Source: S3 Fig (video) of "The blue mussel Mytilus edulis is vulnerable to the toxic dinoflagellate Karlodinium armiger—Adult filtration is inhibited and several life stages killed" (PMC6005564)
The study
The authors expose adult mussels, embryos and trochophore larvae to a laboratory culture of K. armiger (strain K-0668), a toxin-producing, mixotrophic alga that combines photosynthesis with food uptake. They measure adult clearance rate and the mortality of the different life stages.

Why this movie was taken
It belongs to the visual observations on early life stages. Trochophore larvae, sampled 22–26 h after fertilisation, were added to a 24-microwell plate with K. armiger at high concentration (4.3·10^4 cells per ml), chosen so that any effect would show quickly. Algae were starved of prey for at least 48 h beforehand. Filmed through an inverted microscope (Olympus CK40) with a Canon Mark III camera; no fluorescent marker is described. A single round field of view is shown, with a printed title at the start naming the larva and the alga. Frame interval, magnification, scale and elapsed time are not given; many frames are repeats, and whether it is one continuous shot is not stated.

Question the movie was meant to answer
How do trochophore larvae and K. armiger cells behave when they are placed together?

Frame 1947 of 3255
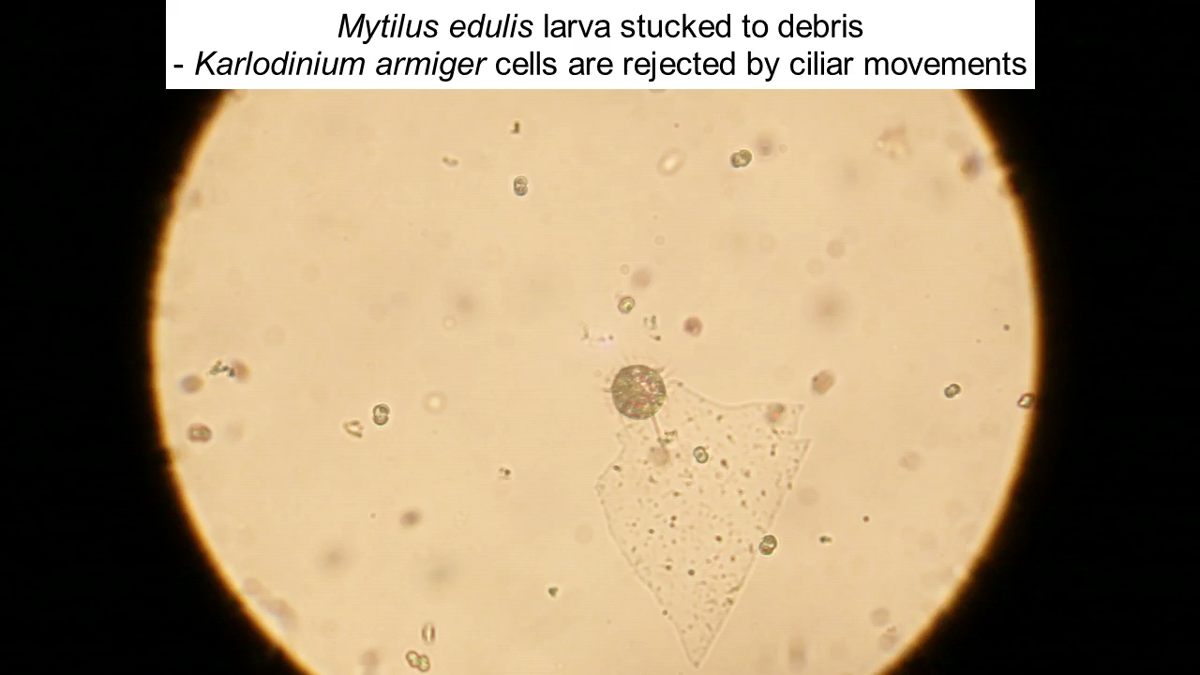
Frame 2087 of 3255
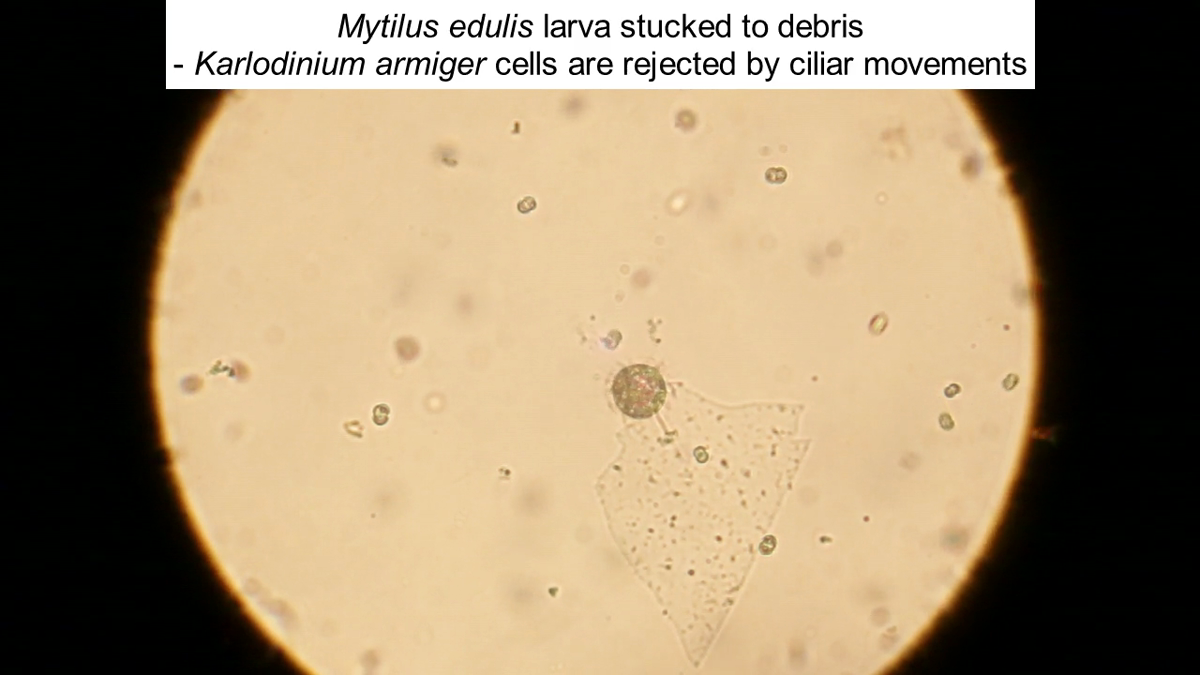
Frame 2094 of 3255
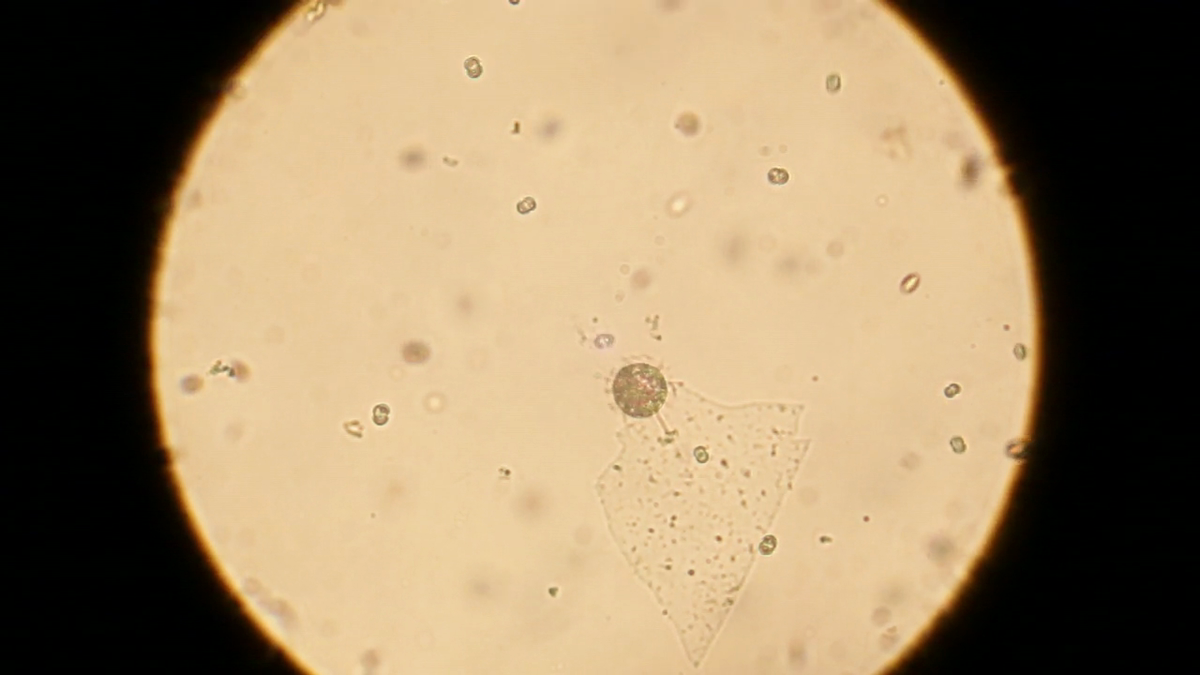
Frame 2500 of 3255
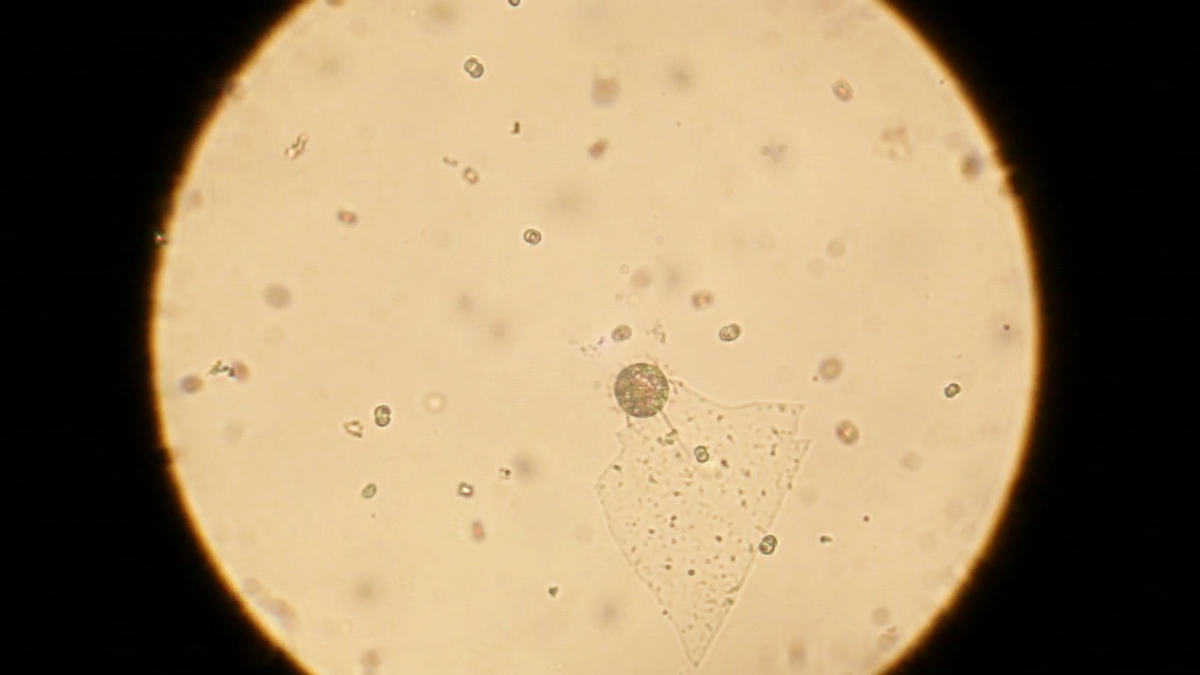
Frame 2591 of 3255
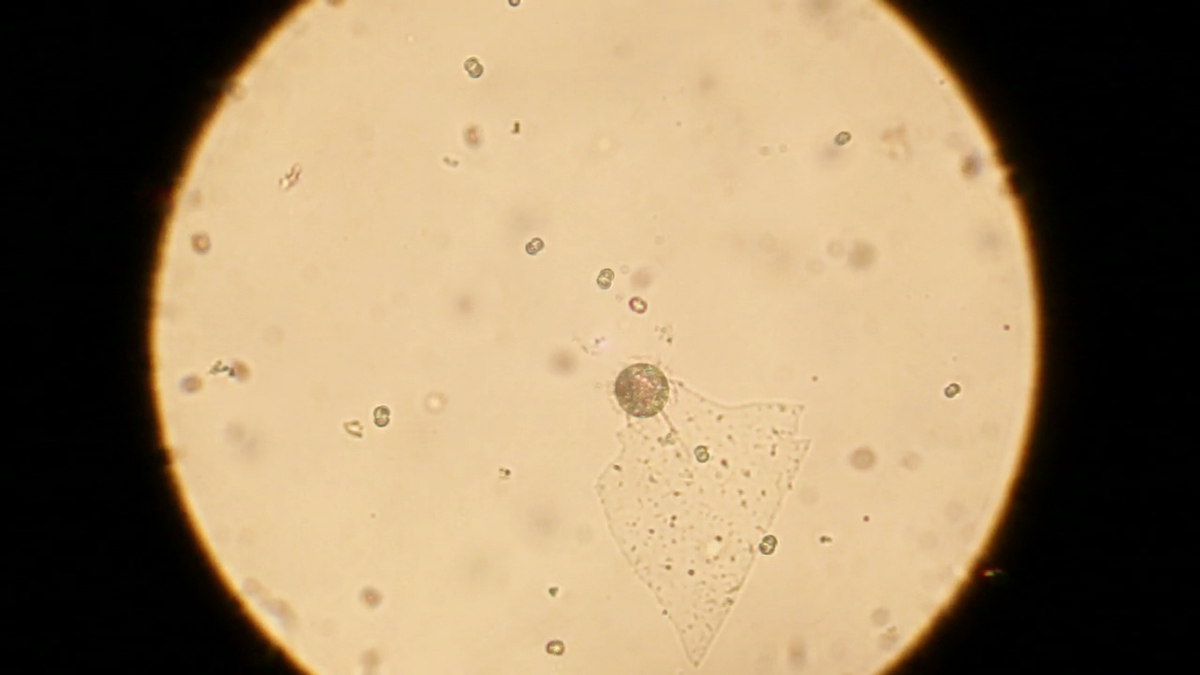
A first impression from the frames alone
A paired alga speeds up as it nears the held larva, as a tracer in a suction current would. Seen: the same two-lobed alga can be followed through most of the scene. It first creeps almost sideways, then its path curves toward the larva. Rough positions from the contact sheets give a step speed that rises as distance falls: slow at four or more larval widths, two to three times faster at about two to three widths, and several times faster again at about one and a half. It turns over as it travels and is later thrown outward without attaching. Inference: anchoring makes the larva a pump, and this cell, which may swim poorly because it is paired or dividing, reports the inflow. A second alga on the other side also creeps inward but much more slowly, so the inflow would have to be directional or weaker at that height above the floor. If so, a stuck larva raises its own encounter rate with its predator while still rejecting each arrival.

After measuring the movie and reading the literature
A stuck mussel larva draws algae back in
Near one ciliated mussel larva stuck to debris, a drifting speck and one alga both sped up as they were drawn in, and the two algae followed at close range moved off again without attaching and then turned back toward the larva.

The decisive test, stopping the cilia, cannot be run on this movie, and everything below comes from one larva. A mussel trochophore is stuck to debris with its cilia beating, among cells of the predatory alga Karlodinium armiger. The first reader claimed that one alga accelerates toward it as a tracer in a suction current.

The acceleration is real. The shot is continuous and the background steady. The alga moves at about 0.035-0.05 larval diameters per six file frames beyond 3 diameters, then 0.09 at 2.5-3, 0.17 at 2-2.5 and about 0.27 near 1.5. Its slow far leg could be background drift, which other out-of-focus bodies also show. It is one of two slow algae followed; the other, on the left, creeps in without accelerating. Any inflow is therefore directional or uneven.

The alga is not special. Its size and two-lobed outline match the other cells, resting ones included, so nothing marks it as paired or a poor swimmer.

Was it swimming to its prey? The best evidence for moving water is a speck a few pixels wide, the only such approaching speck found. It comes in on the same side and speeds up from 0.09 at 3.5 diameters to 0.66 on arrival. A speck does not hunt. The alga moves about half as fast at equal distance, so swimming or height may also matter.

What happens on arrival was missed. A second alga leaves and returns repeatedly, with clear close approaches at frames 2197, 2401 and 2503. The named alga also leaves without attaching and is moving back in when the scene ends. That is two of two algae that could be followed at close range; others were not counted. Outward moves often carry a red, defocused rim, which suggests outflow in another plane. But two earlier retreats lack it, the left alga reddens without moving, and the named alga is red while returning. The three-dimensional loop is an inference.

Around an embryo without visible cilia most nearby algae barely move and touching cells stay attached, though a few move in steadily at 0.08-0.10. The control is supportive, not clean.

The source paper reports only that ciliary flow forces algae away. Recirculation near wall-attached ciliary feeders and entrainment by tethered larvae are known. What is left as new is the setting: the returning particle is the larva's attacker. Whether sticking raises encounters is untested; the tracks show repeat visits by the same cells, not more attackers.

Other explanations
Chemotactic approach by A: K. armiger is attracted to mussel embryos (paper), and a few algae move in at 0.08-0.10 around a non-ciliated embryo, so swimming may add to A's motion. It cannot move the speck. As sole cause of A's acceleration about 0.12.
Bulk drift or convection: the pale body drifts 2-5 px per step down-frame without deflection and other defocused bodies drift too. A's far leg (1-2 px per step) may be drift, about 0.4. Steep acceleration inside 3 D toward the larva is not explained by it, about 0.05.
Identity error near 2509-2521 (steps of 25 and 16 px; frames between not decoded): about 0.05. It would remove A's return but not its acceleration.
Pure suction with no return flow: disfavoured by C and A, about 0.1.
C and A circling actively as attackers: about 0.25; the embryo movie shows attachment instead, but only a flow map could exclude it.
Rim colour reflecting cell tilt rather than height: quite possible, about 0.4, since B reddens when seen end-on.
Stage drift, splice or repeated frames: excluded.

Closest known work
PMC12854670 (opened at passages), the nearest: sessile ciliates are raised off the surface and tilt to avoid recirculating microcurrents and reprocessing depleted water; it cites Pepper et al. 2010 'Nearby boundaries create eddies near microscopic filter feeders', Pepper et al. 2013 and Emlet 1990 on tethered ciliated larvae. I did not open those originals. Same: held ciliated body near a wall, inflow and recirculation. Different: feeders and food; here the returning particle is the larva's attacker.
PMC3751302 (opened at passages): suction-tethered pilidium larvae entrain algae from a broader upstream region; held millimetres from walls, algae are food.
PMC6005564 (source, opened): reports only the pushing away.
What is left as new: two attacking algae, at one held mussel larva, seen to come back after being moved off. Searches found no such report, but word search of the open collection is limited.

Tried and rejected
B as a second accelerating tracer: no distance dependence. The pale defocused body as a tracer: passes straight by and reveals background drift. A as a dividing pair: rejected on size and shape. Automated speck tracking at the larva mostly returned granules and cilia on its body; beyond 1.1 D it gave the one approaching speck and a short track leaving on the far side whose speed does not change steadily (0.131, 0.052, 0.106). Rim colour as a clean height gauge: weakened by B and by A at 2593. The free-swimming scene was only viewed; refocusing and larval movement made it unsuitable.

